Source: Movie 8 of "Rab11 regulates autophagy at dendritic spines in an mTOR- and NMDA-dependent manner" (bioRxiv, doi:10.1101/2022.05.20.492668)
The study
The authors use cultured rat hippocampal neurons to ask how autophagy at the postsynapse is controlled, by blocking mTOR kinase with the inhibitor INK128 and applying NMDA briefly to induce chemical long-term depression.

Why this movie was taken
It belongs to the live autophagy assay. It shows a fragment of one dendrite, about three weeks in culture, transfected the day before with EGFP-LC3 (green; LC3 associates with autophagosome membranes, which can appear as puncta) and Scarlet-I (magenta; a fill showing dendrite and spine shape). Single panel, both channels merged; Movies 6 and 7 show the channels separately. INK128 (300 nM) was given for 15 min, then NMDA (50 µM) for 3 min, then medium with INK128. Spinning-disc stacks were taken every 2 min and shown as maximum projections. The printed clock runs from 6' to 44', in minutes after NMDA application. Scale bar 2.5 µm. The white arrowhead is the authors' mark.

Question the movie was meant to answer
Does the EGFP-LC3 signal in the dendrite and its spines change after this treatment, and if so where and when?

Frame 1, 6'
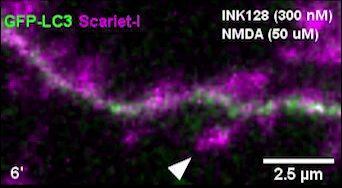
This dendrite carries spines, the small protrusions that hold the receiving side of excitatory synapses, and Scarlet-I fills the cytoplasm so the shaft and spine heads can be seen. EGFP-LC3 is partly a soluble cytosolic protein; when autophagy starts, LC3 is coupled to lipid on the growing autophagosome membrane and can concentrate into a punctum. In well-fed cells mTORC1 restrains this by inhibiting the ULK1 complex. INK128 should lift that brake, while brief NMDA drives calcium entry and phosphatase signalling that weakens synapses. The experiment asks whether the two together make autophagosomes form, and whether they do so in spines or only in the shaft.

Six minutes after NMDA, the dendrite holds most of its LC3 in the shaft, as an uneven band with several brighter patches. These could be early autophagosomes, vesicles already present, or uneven soluble LC3; a single frame cannot separate them. The spine heads are mostly Scarlet-I with little LC3, including the marked one on the lower side of the shaft, whose neck is barely resolved. That spine therefore shows no clear autophagosome yet. Both drugs have already acted, so this is an early post-treatment state, not an untreated baseline.

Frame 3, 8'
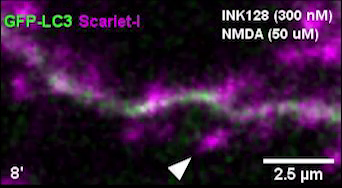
The dendrite still keeps its LC3 in the shaft, and the patches there have not stayed put. Beyond the marked spine, the separate LC3 patches and the brightest spot seen at 6' have given way to a fainter, more even band mixed with Scarlet-I, while the shaft on the other side now carries a smoother LC3 streak. This weakens the reading of those patches as stationary autophagosomes. They were more likely soluble LC3 unevenly spread through a thin shaft, or small vesicles that moved; two minutes between stacks is too long to follow a moving vesicle, and a slight focus change could also soften them.

The marked spine head remains Scarlet-I with no distinct LC3 punctum, so no autophagosome is detectable there yet. Its fill looks somewhat more compact, and the broad spine opposite looks dimmer. NMDA-induced depression can shrink spines in other studies, but one interval cannot separate that from ordinary spine motility or noise.

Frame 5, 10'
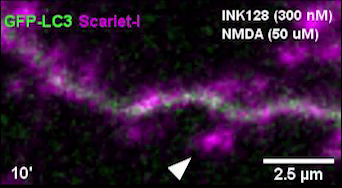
The dendrite still shows no sign of assembling a lasting autophagosome ten minutes after NMDA: LC3 stays in the shaft at nearly the level of 8', and no spine has gained a distinct punctum. The LC3 streak near the marked spine looks fainter and grainy, but this whole stack is noisier, outside the dendrite too, so the grain does not show that LC3 has dispersed or that a membrane-bound pool has come apart. What can be said is that no shaft patch has strengthened in place, as LC3 lipidated onto a growing membrane should tend to do. Soluble LC3 in an uneven shaft and small moving vesicles both remain possible, and the weak specks scattered along it cannot be counted as vesicles.

The marked spine head is again broad and filled with Scarlet-I, so its compact look at 8' was not the start of lasting shrinkage. Probably it reflects actin-driven spine motility or a slight focus change. If INK128 and NMDA are already activating ULK1 here, that signalling has not yet produced a structure this assay can resolve.

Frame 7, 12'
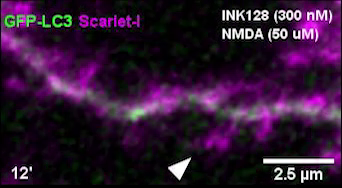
The dendrite now concentrates LC3 at one point in the shaft: a compact spot, brighter than anything at 10', sits at the bend almost 3 µm from the marked spine, near the base of a faint neighbouring spine. Scarlet-I does not brighten equally there, so a local bulge of cytoplasm is unlikely to explain it. This is the best candidate so far for LC3 gathering on a membrane, perhaps a forming autophagosome or one carried in along microtubules. Two-minute sampling cannot tell these apart, and the spot must persist before it counts as more than a passing fluctuation.

The marked spine still has no LC3 punctum, and its fill looks dimmer and more broken up. Beside it, a thin Scarlet-I protrusion with little LC3 now extends from the shaft where there was only faint signal. Probably this is actin-driven spine or filopodial motility, or a protrusion swinging into better view; neither change yet shows NMDA-driven remodelling.

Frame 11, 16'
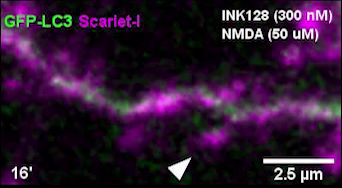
The dendrite did not keep the LC3 spot that appeared at the bend. By 14' it had gone, and at 16' the bend holds only a weak, spread LC3 signal. A growing autophagosome usually lasts for several minutes, so the 12' spot was more likely a vesicle passing through or a brief fluctuation than local assembly, though a structure that left along microtubules would look the same. LC3 elsewhere in the shaft forms short patches that rearrange between stacks, with none clearly persisting.

The marked spine dimmed and stretched at 14', then regained a compact head filled with Scarlet-I. A hint of LC3 on its shaft-facing side is too weak to call a punctum. The thin protrusion beside it has faded, while the spine below the bend has become easier to see. Such reversible, opposite changes fit actin-driven motility or shifting focus better than uniform NMDA-induced shrinkage. Sixteen minutes after NMDA, autophagosome formation in spines is still not demonstrated.

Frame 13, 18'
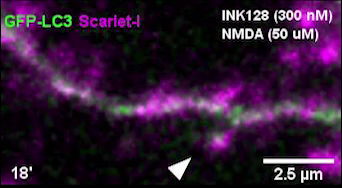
The marked spine now seems to be gaining LC3: its compact head has a pale centre where LC3 and Scarlet-I overlap, about as bright in LC3 as the average shaft and clearly stronger than the hint at 16'. LC3 in the head rose by roughly 70% in two minutes while its Scarlet-I rose by only about 20%, so a head that has rounded up or come into better focus does not explain all of it. LC3 gathering on a membrane inside the head, or a vesicle that has just arrived, would look like this. It remains a candidate that must persist or brighten relative to the fill.

In the shaft, LC3 forms a patch at the bend and another near the base of the marked spine. The bend patch lies about 0.4 µm from where the 12' spot sat and stands out no more than the other patch, so it does not show that the 12' structure came back or that the bend is a special gathering site. Whether shaft LC3 feeds the spine cannot be seen.

The spine below the bend has nearly faded while an oblique Scarlet-I protrusion opposite the marked spine has sharpened, again more like motility or focus than uniform shrinkage.

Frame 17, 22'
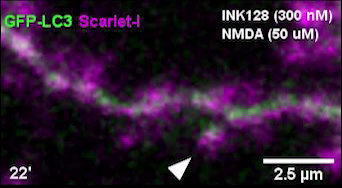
The marked spine again holds LC3 in its head, now off-centre, which strengthens the case for LC3 gathering there. The signal seen at 18' weakened by about a quarter at 20', with little change in the Scarlet-I fill, and at 22' it is back to its 18' strength at the shaft-facing side, while Scarlet-I extends farther out. It now exceeds the average shaft by about a quarter, though not the brightest shaft patches. Soluble LC3 should follow the fill, so this offset favours a membrane-bound pool near the neck, perhaps an early autophagosome or an arriving vesicle. Part of the offset also appears along the shaft in this stack, so channel misalignment contributes, but the shift in the head is larger. The pool fluctuates and is not yet growing steadily.

In the shaft, the bend patch had weakened by 20', so lasting assembly there looks unlikely. LC3 near the marked spine's base remains, but is now part of a streak running along the shaft. No transfer from shaft to spine is visible. The spine below the bend has reappeared and the oblique protrusion has blurred, continuing the reversible motility or focus changes.

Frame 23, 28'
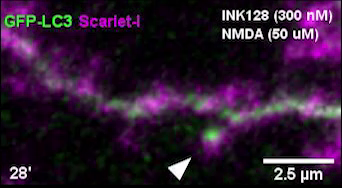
The marked spine has now built up a distinct LC3 punctum, the first in this dendrite to outshine the shaft and last across stacks. The weak, fluctuating LC3 of 18' to 22' became a compact pale spot at 24', brightened sharply by 26' and holds or gains slightly at 28', in nearly the same place and now close to twice the average shaft. Scarlet-I stays mostly on the outer side of the head and does not brighten in step, so rounding or refocusing of the head no longer explains the signal.

This main rise takes about 6 minutes and follows weaker LC3 in the same head since 18'. Growth in place fits LC3 being lipidated onto a growing autophagosome membrane inside the spine, probably helped by mTORC1 inhibition freeing ULK1. What NMDA adds is open: in other work brief NMDA raised LC3 puncta in dendrites within 15 minutes [PMC8814153], while another study found autophagy inhibited during NMDA-induced depression [PMC7293213]. No LC3 spot is seen crossing from the shaft, although a small vesicle could have entered between stacks and then gained LC3. LC3 on an endosome, or an aggregate, also remains possible. Shaft LC3 still rearranges without a comparable lasting punctum, so the response looks local to this spine.

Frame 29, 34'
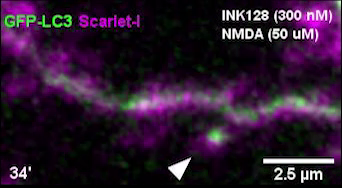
The marked spine is holding on to its LC3 punctum rather than adding steadily to it. The punctum looked dimmer and stretched toward the neck at 30', was compact and bright again at 32', and remains at 34' at about its 28' strength. Scarlet-I in the head varies only within its earlier range, so the LC3 is not simply following the fill, which fits a membrane-bound pool better than soluble protein. About 10 minutes in nearly the same place, counted from 24', makes a passing vesicle unlikely and suits an autophagosome that has formed and stayed. The 30' dip was probably motion or focus. Closure, cargo and acidification cannot be judged here, and an LC3-bearing endosome remains possible.

At 32' LC3 is displaced from Scarlet-I toward the same side in the shaft as in the spine, so about half of the spine's offset in that stack is channel misalignment. At 28', when the two signals were aligned in the shaft, the punctum still lay about 0.15 to 0.2 µm nearer the shaft than the fill, so its position on the shaft-facing side of the head is probably real. A shaft patch beyond the spine is visible at 32' and 34', too briefly to call lasting. No LC3 is seen leaving the spine.

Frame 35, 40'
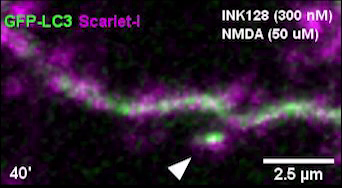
The dendrite as a whole now carries more LC3: between 34' and 40' the shaft brightens by about 30%, while its Scarlet-I changes little, so thickening of the shaft or refocusing is unlikely to explain it all. Soluble LC3 moving in from the parent dendrite, more LC3 on small vesicles, or slower LC3 turnover could each raise it, and this movie cannot separate them. Other dendrites of the same neuron, in the companion whole-cell movie, show no such rise.

The marked spine still keeps its punctum, about 16 minutes after it became distinct, and LC3 there remains stronger than in the shaft. It was brighter at 36', smaller and dimmer at 38', then bright again at 40', slightly above its 28' to 34' level. Because the shaft rose more, the punctum's lead over the shaft has narrowed. Long retention still favours LC3 anchored to a membrane, most likely an autophagosome held in the head, though an endosome or aggregate is not excluded. At 40' it is elongated parallel to the shaft, perhaps from rotation or a neighbouring vesicle, but its size is too near the resolution limit to tell.

Faint LC3 between head and shaft at 36' did not persist as a track, so no exit or delivery is shown. The brightest shaft patch lay progressively nearer the spine's base from 34' to 38' and had spread out by 40'; this could be one moving vesicle or several different ones.

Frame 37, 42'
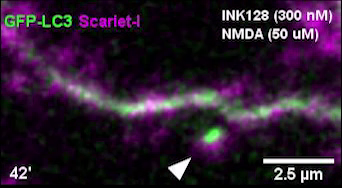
The marked spine is keeping its LC3 punctum 18 minutes after it became distinct and is now adding to it. At 42' the spot is a bright oval, larger and brighter than at 40' and well above its 28' to 34' level, with less Scarlet-I overlap, while the fill remains on the outer side of the head. After the dip at 38' this makes two successive rises, with shaft LC3 staying close to its 40' level, so slow further gain of LC3 is likelier than a steady plateau. A membrane still recruiting LC3, or a second LC3-bearing vesicle joining the first, would do this. The spot has tilted and moved by only about 0.1 µm, so an elongated autophagosome may be turning in the head, although noise and focus could do the same.

EGFP dims in acid, so the sustained brightness gives no sign that this structure has matured into an acidic, degradative compartment. LC3 on the cytosolic face would escape that quenching, so fusion with a lysosome is not excluded.

The shaft holds the higher LC3 level it reached by 40', but redistributes again: the patch beyond the spine has spread and another spot lies nearer the spine's base. Neither has yet shown comparable persistence, and no LC3 is seen leaving the spine.

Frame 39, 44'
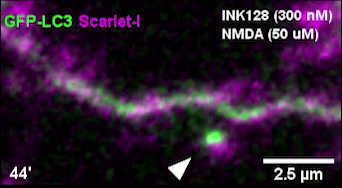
The marked spine keeps its LC3 punctum to the end of the record, 20 minutes after it became distinct, and it is still the strongest LC3 concentration in this dendrite. The tilted oval of 42' is now rounder, somewhat larger and carries more LC3, within about 0.1 µm of the same place, even though the shaft has dimmed a little. The punctum now holds at least one and a half times the LC3 it had at 28', so the structure has probably kept recruiting LC3, or gained a second LC3-bearing vesicle, rather than only being retained. Scarlet-I still lies mainly on the outer side of the head. The spine most likely holds an autophagosome that began gathering LC3 at about 16' to 18', became distinct by 24' and stayed, though an endosome or aggregate remains possible.

Shaft LC3 keeps redistributing: the spot near the spine's base has spread out, and a streak has strengthened just beyond it. The bend also holds a patch, but it shifts by up to about half a micrometre between 40' and 44' within a brighter shaft, so it is not evidence of one lasting structure.

The LC3 response is therefore delayed and clearest in one spine, with a later, more diffuse rise in the shaft. Without untreated or single-drug dendrites here, it cannot be assigned to INK128, NMDA or their combination.

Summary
In neurons, mTORC1 restrains the ULK1 complex that starts autophagy. INK128 should lift that restraint, while brief NMDA triggers depression signalling at synapses. When autophagosomes form, soluble LC3 is coupled to lipid on their membranes and can appear as a punctum. From 6' to 16' this dendrite kept LC3 mainly in the shaft, in patches that rearranged between stacks; a bright spot at the bend at 12' was gone by 14'. The marked spine held Scarlet-I but no clear punctum. A hint of LC3 in its head at 16' rose to about the shaft level at 18', dipped at 20' and returned at 22'. A compact spot became distinct at 24', nearly doubled the shaft level by 26' to 28', and held near that level to 34'. From about 36' the whole shaft gained roughly 30% more LC3 without a matching rise in Scarlet-I. The punctum, after a dip at 38', then grew again, ending at 44' with at least one and a half times its 28' LC3. This probably reflects an autophagosome forming or arriving and then being retained, though an endosome or aggregate is possible. Scarlet-I in the spines fluctuated reversibly, so lasting shrinkage was not established. No LC3 was seen entering or leaving the marked spine.

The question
Yes: LC3 changes, most clearly in the marked spine. Its head lacks a punctum at 6' and 12', has a weak LC3 signal from about 16' to 18', a distinct spot at 24' with its main rise by 28', and a second, slower rise from 40' to 44'. The shaft shows a different response: short-lived patches throughout, then a diffuse rise from about 36' that other dendrites of this neuron do not show in the companion whole-cell movie. No other spine in this fragment shows a comparable punctum. The companion movie marks three more sites; at one, a spine on the parent dendrite has a faint LC3 spot from about 10' to 22' that is then lost, so lasting retention may not be general. The movie answers where and when clearly for this one spine, but only partly for the response to treatment: it has no pre-treatment frames and no untreated or single-drug controls, and LC3 alone does not prove autophagosome identity. Other work is divided on NMDA itself: one study found more dendritic LC3 puncta 15 minutes after an NMDA pulse [PMC8814153], another found autophagy inhibited during NMDA-induced depression [PMC7293213].

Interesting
1. Shaft LC3 rises by about 30% after 34', later than the spine punctum, while Scarlet-I stays nearly level. It could be LC3 arriving from the parent dendrite, many small unresolved LC3 vesicles, or slower turnover; a partial focus effect is possible. The rise is fairly certain, its meaning is not. Lipidation-deficient LC3 and a lysosome inhibitor, in many dendrites, would test it.

2. The LC3 punctum stays in the spine for 20 minutes without visible exit and gains LC3 in two phases, up to 28' and again from 40'. In hippocampal slices after depression, complete autophagic vesicles gathered in the shaft near spine bases, while small, incompletely sealed ones were seen in spine heads [PMC8814153]. One organelle may have grown twice, or a second may have joined it. Retention and later gain of signal are fairly certain; a single organelle is only probable. Photoactivatable LC3, ATG9 or ATG13, faster imaging and correlative electron microscopy would help.

3. Scarlet-I in the marked head totals about the same at 44' as at 6', but its bright part lies about 0.2 µm farther out, on the side away from the punctum. The spine has therefore not clearly shrunk; the LC3 structure may displace cytoplasm, or the head may have moved. Confidence is low, because the fill fluctuates and the channels shift by up to about 0.15 µm between stacks. Measuring fill and punctum position in many spines, with a channel-alignment standard, would test it.

